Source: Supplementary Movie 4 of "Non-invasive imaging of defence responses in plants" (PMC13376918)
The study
The authors build plants that glow without added substrate, using the fungal bioluminescence pathway, and place the luciferase gene under promoters responsive to jasmonic or salicylic acid. They image these reporters during normal growth, wounding, and pathogen or whitefly attack.

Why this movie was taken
It belongs to a set comparing needle wounding, needles dipped in whitefly extract, and live whiteflies. Here a leaf of a 4-week-old Nicotiana benthamiana plant was wounded with needles without whitefly extract (the methods describe a phosphate-buffer mock; the movie label does not mention buffer). This is the control line: luciferase (nnLuz) is driven by the constitutive 35S promoter, not a hormone-responsive one. The signal is the plant's own light, which can also depend on tissue metabolism. Single panel, false colour: black/blue is low, through purple and orange to white for high (bar 0 to 16380). Sony camera, 30 s exposures, one every 30 min for about 7 days; printed clock 0 to 165 hours. No scale bar.

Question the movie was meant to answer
Does light emission from a constitutively glowing plant change after needle wounding, and if so where and when?

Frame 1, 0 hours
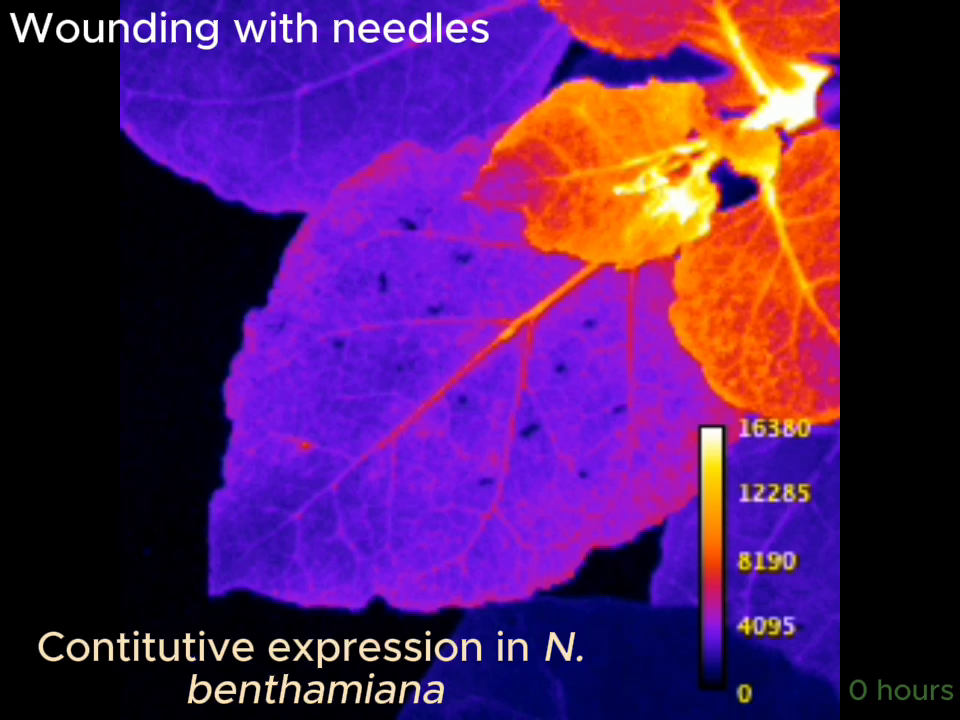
The plant makes its own light from caffeic acid, a phenylpropanoid intermediate that also feeds lignin and defence phenolics. In the fungal pathway, as known from other work, enzymes convert caffeic acid to hispidin, then to 3-hydroxyhispidin using NADPH and oxygen; nnLuz oxidises this luciferin and emits a photon, and a further enzyme can recycle the product. Because 35S drives nnLuz here without needing jasmonate or salicylate, a change after wounding would point first to substrate supply, cofactors, oxygen or cell viability, although 35S activity and enzyme turnover are not perfectly fixed.

At the start, light output follows developmental stage: the shoot apex and youngest leaves glow most, some near the top of the scale, while the expanded target leaf sits around 4,000 units. Its midrib and lateral veins outshine the lamina, probably because vascular tissue is thick and rich in phenylpropanoid metabolism. The needles have already killed or emptied small patches of mesophyll, leaving about a dozen dark spots scattered between the veins on both sides of the midrib. The surrounding cells show no clear bright rim yet, so any wound response has not reached light output. One small bright point on a lateral vein toward the tip is of unknown origin.

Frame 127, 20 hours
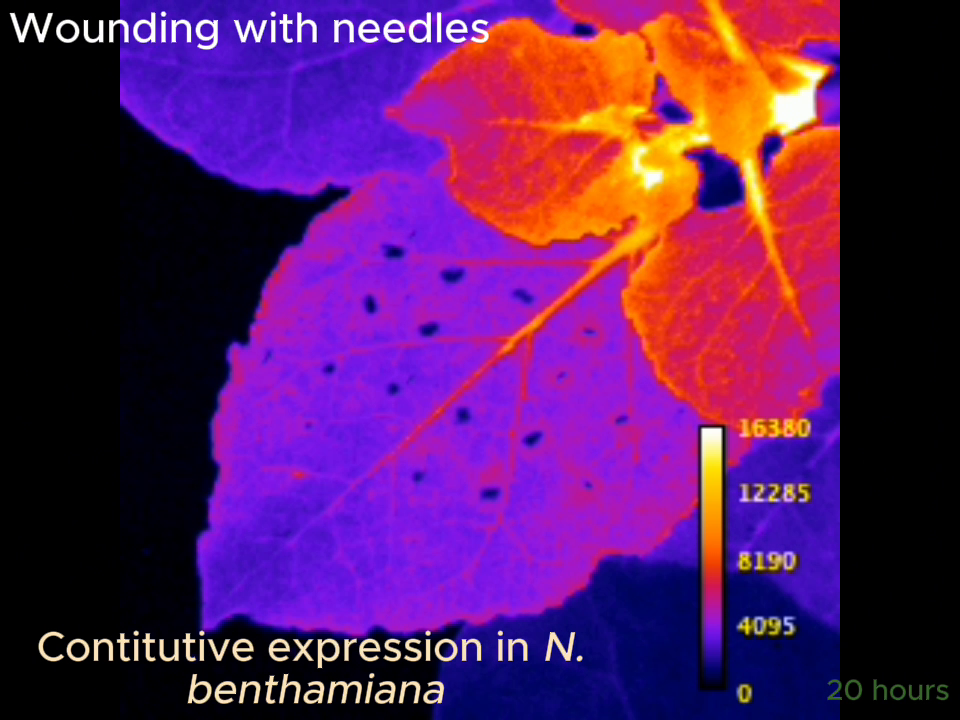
Cells around the needle wounds dim in two bouts before the sites settle. Within about an hour, diffuse dim zones form around many punctures and the dark area at the larger ones roughly triples. At several small sites the dimming retreats within a few hours, so those cells were suppressed, not killed; at large sites it stays as compact dark centres, largest at about 15 hours, which fits death or drying. From about 7 hours, cells around three more punctures, one near the leaf base and two across the midrib, dim again: each dim disc opens into a ring that recovers from the inside and fades by about 17 hours. At the basal puncture the ring clearly moves outward over several hours. A diffusing wound product, or a brief local loss of oxygen or substrate, could do this, but nothing here reports the cause.

Around small punctures across the midrib, surviving cells now outshine the lamina by about 15–25%, probably because wound-induced phenylpropanoid flux supplies more caffeic acid.

The wounded lamina rises about 15% by 15 hours and then eases, but the unwounded mature leaf follows it more weakly, so this swell is plant-wide and need not be a wound response. The young leaves expand and dim, probably as they mature.

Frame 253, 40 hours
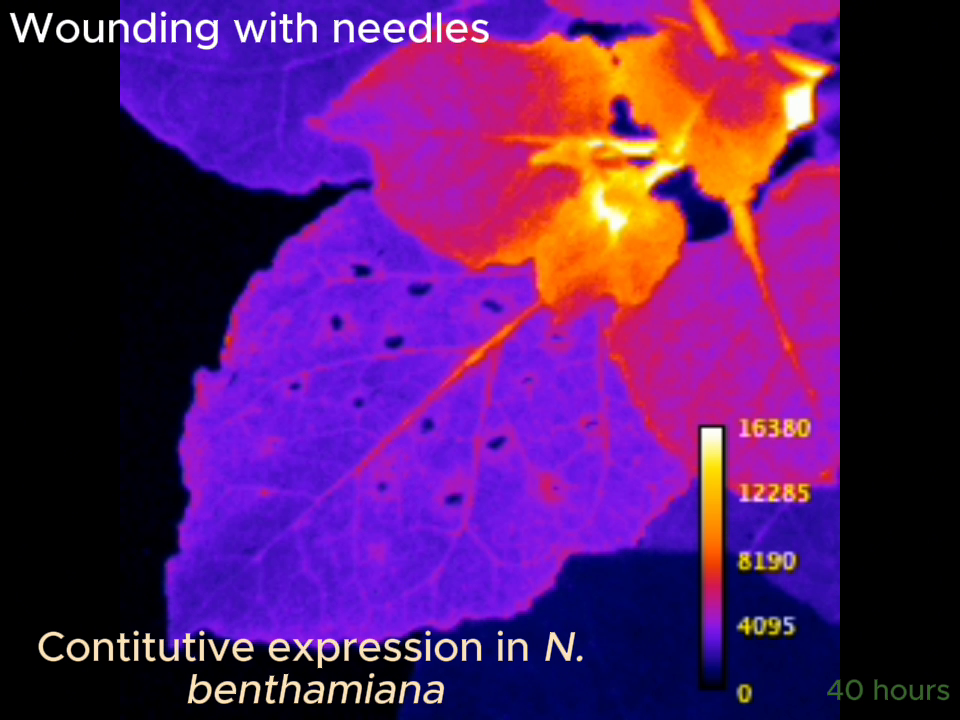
The wound response is becoming local: living cells around the needle sites gain light relative to the lamina. Halos sharpen from about 30 hours. The strongest, around a nearly closed puncture on the shoot-facing half, climbs from about 4,900 to nearly 5,700 units by about 40 hours, almost half again as bright as the lamina beside it, which barely changes; plant-wide brightening cannot explain it. Larger punctures, including some across the midrib, now carry weak rims too, roughly 5–20% above the lamina, and a tiny dim puncture toward the tip has become a glowing patch. Since 35S needs no hormone cue, these cells probably have more caffeic acid as they build phenolics and lignin-like barriers; raised respiration or NADPH supply could contribute.

The dark centres no longer enlarge and most look smaller, partly because bright rims encroach on them, so cell death seems contained.

Beneath this, the whole shoot dips near 25 hours and swells again near 35–40, about a day after the first swell; the apex, the wounded lamina and, weakly, the unwounded mature leaf share it. That points to a daily rhythm, with two cycles seen. The unwounded young leaves keep expanding and dimming, one from its tip toward its base, matching the tip-first maturation known in many dicot leaves.

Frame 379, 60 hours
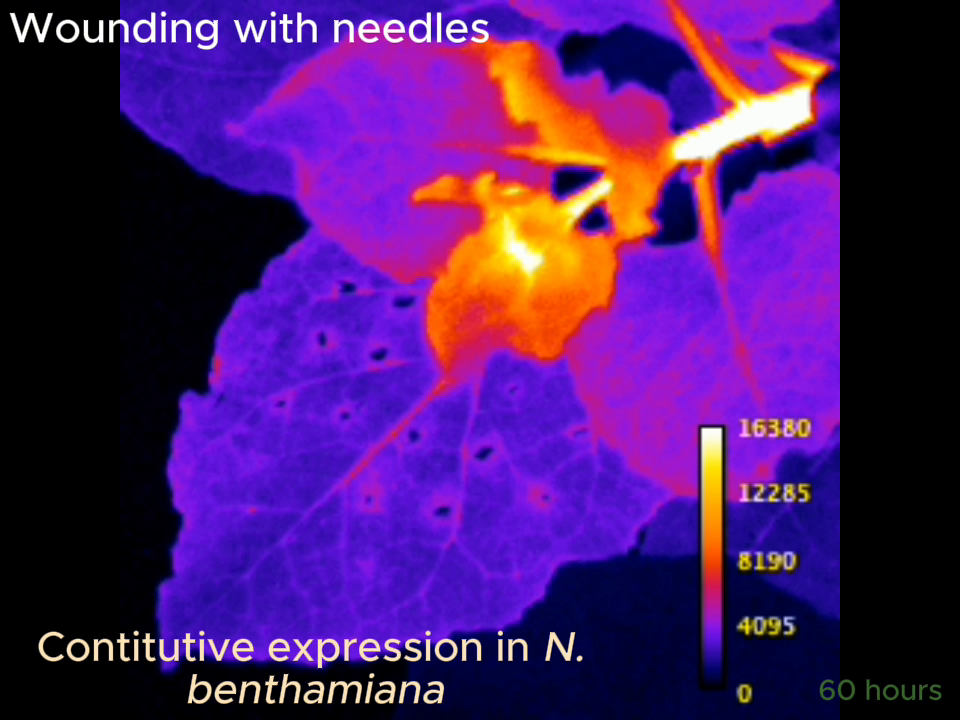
The wound response loses absolute brightness but keeps its contrast. The strongest halo falls from nearly 5,700 to about 4,300 units while the lamina falls alongside it, so its cells still outshine their neighbours by about 40%. Its small dark centre shows again, so glow had masked it rather than healing closed it. Rims now mark most larger punctures on both sides of the midrib, about 15–30% above the lamina, up from 5–20%. Their absolute output is no higher than at 40 hours, so the gain is light retained while the lamina dims. Border cells probably keep high caffeic-acid flux for wall phenolics and lignin-like sealing. Dark areas do not spread; their apparent size shrinks.

The whole shoot dips again near 50 hours and recovers by 60, strongly at the apex (about 12,000 to 14,600 units) and only slightly in wounded and unwounded mature leaves. With the earlier dip near 25 hours and swell near 35–40, this is the third crest about a day apart, so a daily rhythm is now likely. It rides on a decline in expanding and mature unwounded leaves.

Stem growth probably exposes more of its intense glow and carries the apex outward; an enlarging young leaf now hides the wounds nearest the wounded leaf's base.

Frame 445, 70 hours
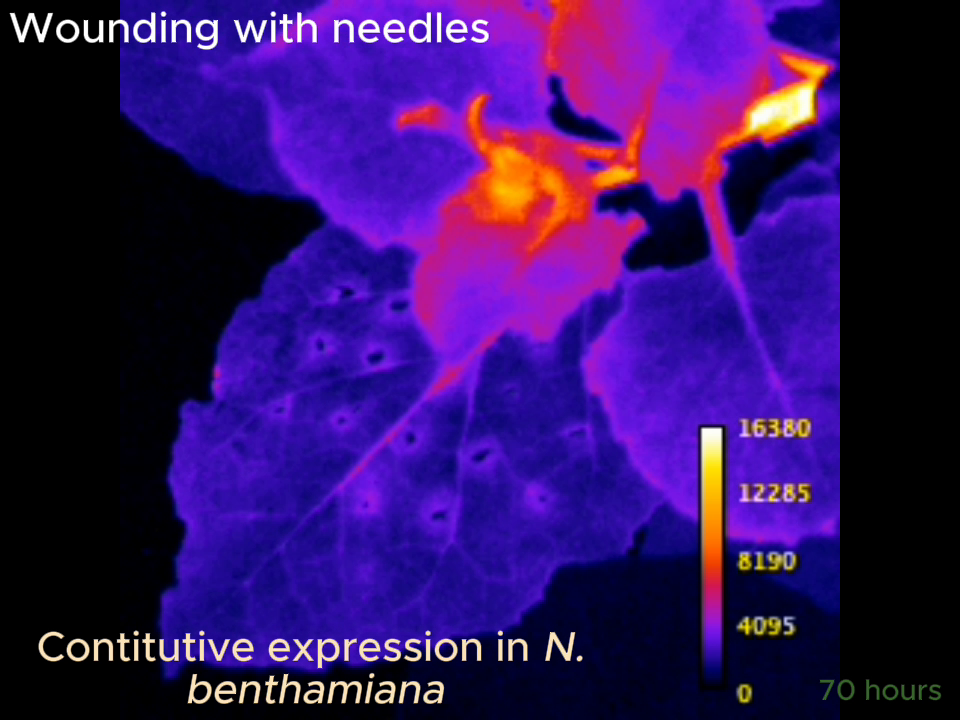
The whole shoot is lowering its light output, so this interval is dominated by plant-wide metabolism rather than by the wounds. The apex falls from near saturation to about 10,000–11,000 units, the young leaf beside it roughly halves, and both the wounded and unwounded mature leaves lose about a quarter of their glow. This is the third decline, after those ending near 25 and 50 hours, so it keeps the daily spacing; but it is much deeper in the mature leaves than the earlier dips, so a net loss now adds to the rhythm. Both probably act through caffeic acid or cofactor supply. In tobacco carrying this pathway, light output follows photosynthetic sugar and falls in prolonged darkness (PMC10363767), so low light during imaging is one possible cause; the movie does not show the lighting. The young leaf also darkens in its distal blade while its base stays bright, consistent with tip-first maturation.

Cells bordering the punctures dim less than the lamina, rising from about 1.3 to 1.5 times its brightness, so the rims reflect retained output, not a new rise. Dead centres do not clearly enlarge, supporting contained damage.

The apex and young leaves swing back and forth over a few hours, probably by circumnutation or petiole movement, so some wounds are hidden by reversible movement as well as growth.

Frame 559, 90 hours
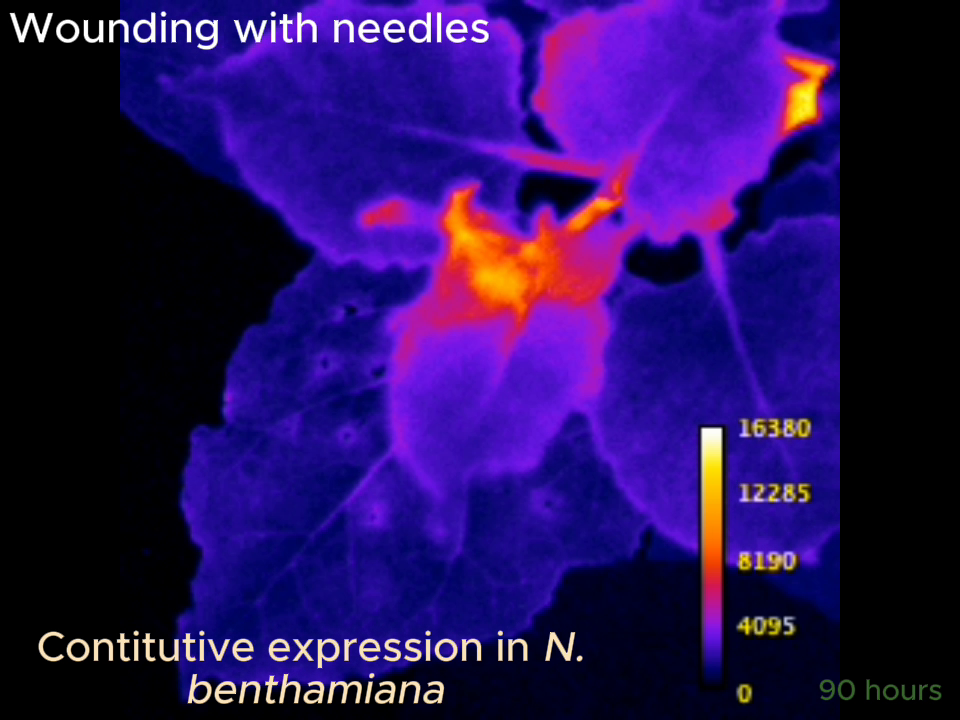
The shoot's light output recovers briefly and then falls again. The apex bottoms near 75 hours, brightens to about 11,500 units near 85 and dims by 90. This crest comes about a day after the one near 60 hours, continuing the series near 35–40 and 10–15. The wounded leaf and the unwounded mature leaf beside it do not swing as far: they hold level or rise slightly from about 78 to 88 hours, then fall together. Because leaves that barely move share the timing, the swaying shoot cannot explain it; a daily rhythm in substrate or cofactor supply can.

A slower decline underlies this and is shared by the unwounded leaf, so most of the loss is not caused by the punctures; leaf ageing or a falling sugar and caffeic-acid supply is likely. The young leaf in front of the wounds enlarges and dims across its distal blade while its base stays bright, further supporting tip-first maturation.

Cells around exposed punctures still glow about one and a half times as brightly as the lamina, though weaker in absolute terms, and no exposed dead centre visibly spreads. The wound response is therefore waning but locally persistent. Several punctures near the midrib have not healed from view; the expanding, moving young leaf now covers them.

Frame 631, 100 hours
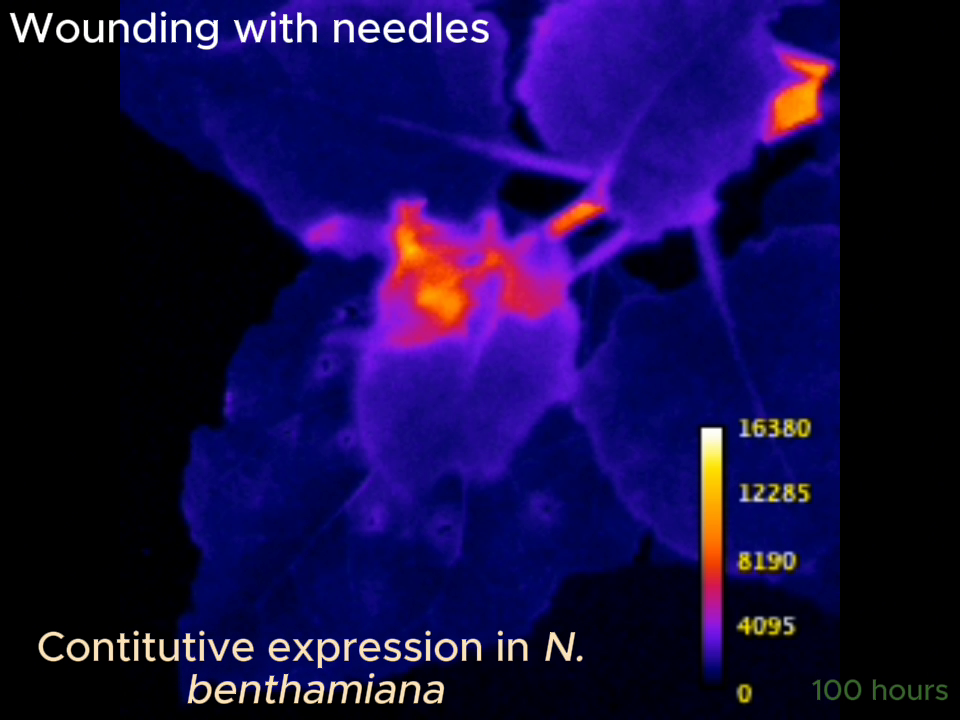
The shoot's light output keeps falling, and the decline hits mature tissue hardest. The wounded leaf and both unwounded mature leaves lose much of their remaining lamina glow, mostly by about 100 hours, with little recovery afterward. Since unwounded leaves fade in parallel, ageing or a shrinking sugar, caffeic-acid or cofactor supply is more likely than spreading injury. The apex dims less: its brightest tissue levels off near 11,000 units, bottoming at about 100 hours and recovering slightly just after. Lows near 25, 50, 75 and now 100 hours keep a roughly daily spacing.

In the wounded leaf, veins now fade toward the lamina, whereas cells around the punctures keep thin glowing rims, about 1.5 to 2 times as bright as their surroundings. These cells probably retain their own phenylpropanoid flux, perhaps for wall sealing, although the rims themselves dim and their contrast grows because the lamina darkens faster. Dead centres do not visibly spread. A small patch on the leaf margin also stands out, cause unknown.

Shoot movement hides and re-exposes bright petioles, so those flashes are not metabolic bursts.

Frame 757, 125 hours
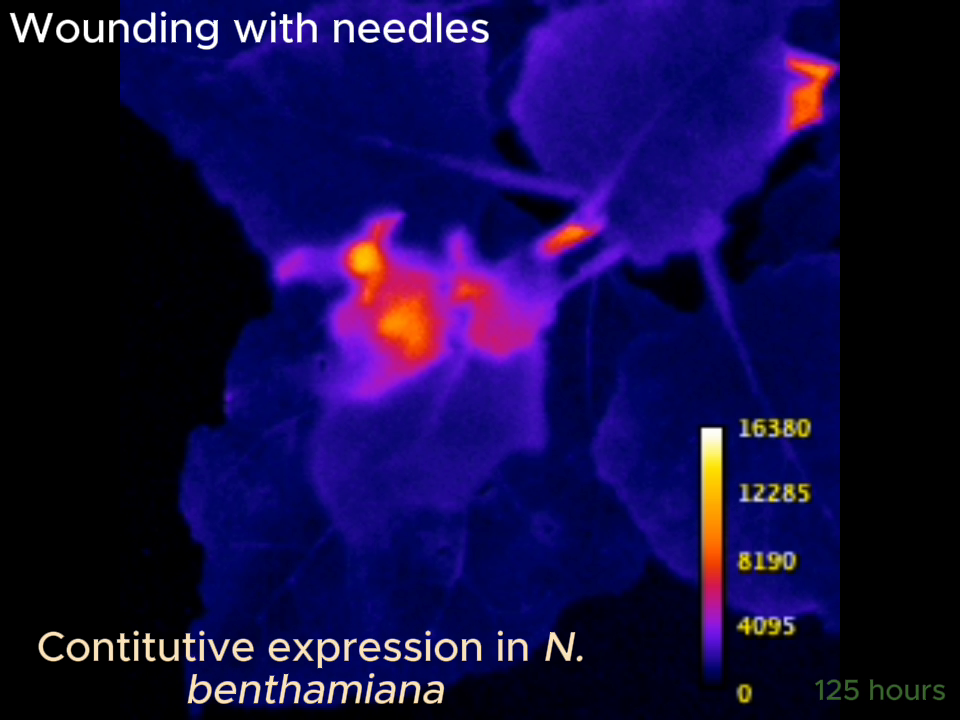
The wound response persists in dim form. Cells bordering the punctures lose absolute output, from about 1,700–2,400 units near 105 hours to roughly 1,400–1,600 by 125, but the lamina stays dim around them, so the sites that remain exposed still show glowing rims around dark centres, about one and a half times or more as bright as nearby tissue. Others disappear only because the young leaf covers them. Border cells probably keep some phenylpropanoid flux; the falling output could mean slowing wall-phenolic sealing or the plant-wide shortage of substrate. Dead centres do not visibly spread. Veins and unwounded mature leaves stay low too.

The apex rebounds modestly near 110 hours and falls again by about 115–120, a weak crest about a day after the one near 85; unwounded mature leaves show it faintly, though continued swaying confounds the apex. Within it, a compact spot runs against this decline, brightening from about 11,000–12,000 units near 100 hours to about 14,000 by 115–120 and easing by 125. It may be a developing organ, such as a bud or leaf base with high biosynthetic flux, or tissue turned toward the camera. The enlarging young leaf dims further in its blade while its base stays bright, extending the tip-first maturation pattern.

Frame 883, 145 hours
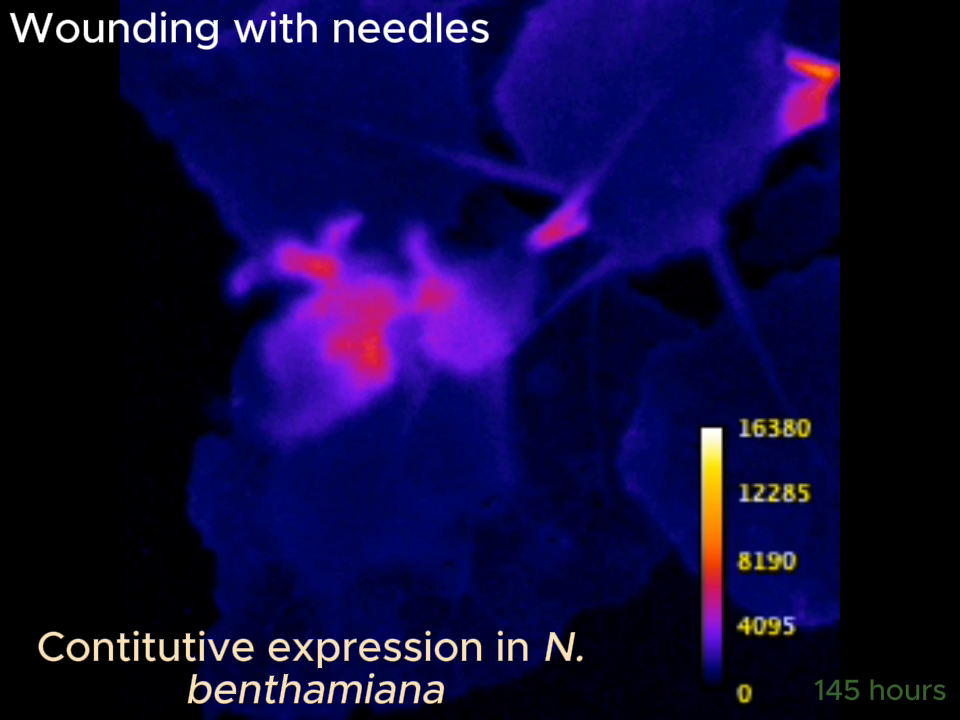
The shoot completes another cycle of light output and then falls to its lowest level so far. Young blades and the unwounded mature leaves brighten slightly near 135 hours, then dim together through 140–145, when the apex reaches only about 6,000–7,000 units. Crests near 10–15, 35–40, 60, 85, 110 and now 135 hours support a daily rhythm, probably in sugar, caffeic acid or cofactor supply. Parallel changes in leaves that barely move make swaying an insufficient explanation, but the movie cannot separate a circadian clock from daily conditions; in tobacco seedlings with this pathway, light output follows a light–dark cycle (PMC10363767). Each cycle sits on a continuing decline.

The compact apical spot dims from about 125 hours and appears elongated, favouring a small organ turning, perhaps a young leaf base, over a sustained metabolic burst. The enlarging leaf's distal blade now nearly matches mature lamina, while its base still glows.

As the shoot swings away, punctures on the basal half of the wounded leaf are uncovered. Cells around them brighten with the whole plant near 135 hours and dim by 145, yet still form rings about one and a half times as bright as the lamina, around dark centres that do not visibly spread. Border cells are therefore still luminescent at this low point of the cycle.

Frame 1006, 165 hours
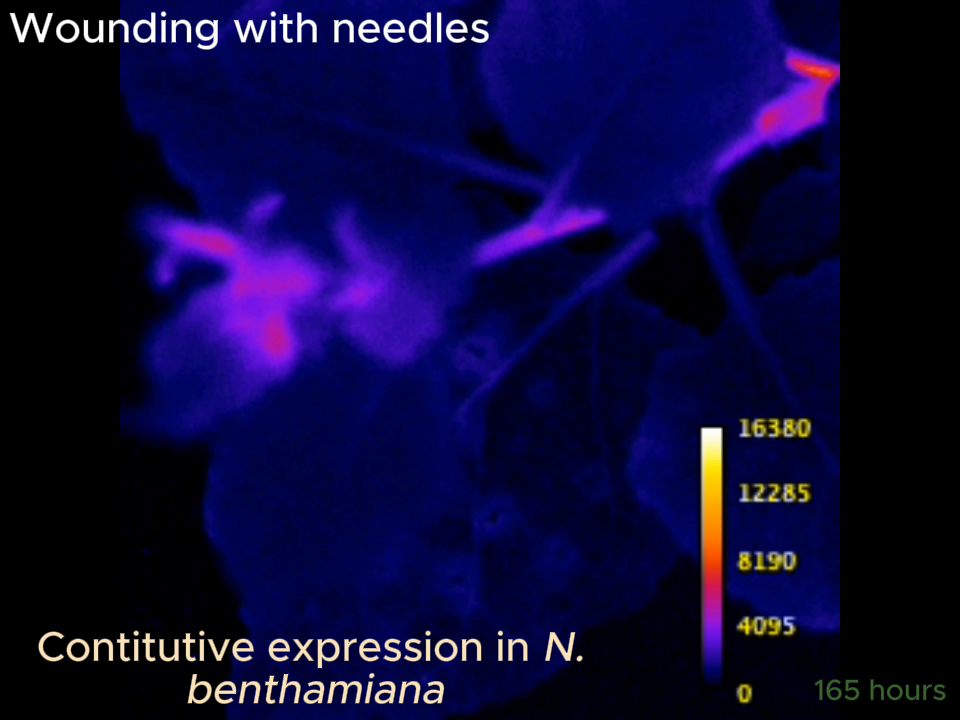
The plant runs one more weak cycle of light output on its long decline. The apex dims until about 150–155 hours, recovers slightly near 160 as some mature tissue also lifts a little, then falls by 165 to roughly 4,000–5,000 units, its lowest yet. This is the seventh crest about a day apart, while the shrinking rebounds suggest a dwindling sugar, caffeic-acid or cofactor supply, though reduced luciferase activity is also possible.

The wound response has not ended. As the shoot swings further away, it uncovers more punctures, including one beside the midrib, whose dark centres still carry faint glowing rings, clearest around 155–160 hours and still plain at 165, when they reach about 1,000–1,200 units against 500–700 in nearby lamina. Bordering cells are therefore still alive and luminescent about a week after wounding, probably with locally retained phenylpropanoid flux. The rings brighten near 160 hours with the plant-wide cycle. The newly exposed bright stem or petiole segments reflect movement, not new synthesis.

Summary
The plant glows by turning caffeic acid into a luciferin that nnLuz oxidises. With 35S driving nnLuz, output probably follows substrate, cofactors and cell viability more than hormone signalling. At 0 hours the apex and young leaves glow most. The mature target leaf sits near 4,000 units, with dark spots where needles killed or emptied mesophyll.

Dark areas grow mostly within the first hour, peak near 15 hours and then stop spreading, suggesting contained death. Some cells around punctures only dim for hours and recover. Surviving border cells brighten: weak rims appear by 20 hours, the strongest halo peaks near 40 hours, and rims mark most larger punctures by 60. They dim less than the lamina and remain visible at 165 hours, probably because bordering cells keep making phenolics for sealing.

Meanwhile the whole shoot dims, wounded or not, in steps about a day apart. Young leaves mature and fade from tip to base, and the apex falls from near saturation to about 4,000–5,000 units.

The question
Largely answered locally. Light falls at the punctures within the first hour and rises around them from the first day. The strongest halo gained about 17% between 30 and 40 hours while the lamina beside it barely changed, so it is a real local rise. Later rims show retained output: contrast grows from about 1.2 times the lamina at 40 hours to 1.5 times or more after 70 hours, while absolute light falls.

No leaf-wide wound effect is needed. The first-day swell of the lamina and the long decline also occur in unwounded leaves here, and a 35S plant carrying whiteflies but no needle wounds swells and declines in the same way. A systemic wound effect in this plant cannot be excluded. For hormone reporters, the lesson is that a wound halo can arise without a hormone-responsive promoter; the 35S leaf pricked with whitefly extract forms similar rims.

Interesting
1. Output crests near 10–15, 35–40, 60, 85, 110, 135 and 160 hours. Both companion 35S plants share the timing, and a 35S plant filmed for seven weeks also oscillates daily, so I am confident of the rhythm. A circadian cause is open: light from this pathway tracks photosynthesis and sugar, and fades in darkness (PMC10363767), which could also explain the decline. Test unwounded plants in constant light and constant dark, with and without sugar or caffeic acid.

2. Between about 7 and 17 hours, three punctures are surrounded by a dim zone that opens into a ring and recovers from the inside; at one near the base the ring clearly moves outward. The cells survive, so something temporarily suppresses light. The event is clear, the cause unknown. Test with calcium, oxygen and pH sensors.

3. Punctures differ. Several small ones on the shoot-facing half have rims by 20 hours; large ones, mostly across the midrib, gain them between 40 and 60. Injury severity may set timing, though leaf position could too. Test with calibrated punctures, viability stains and lignin staining.

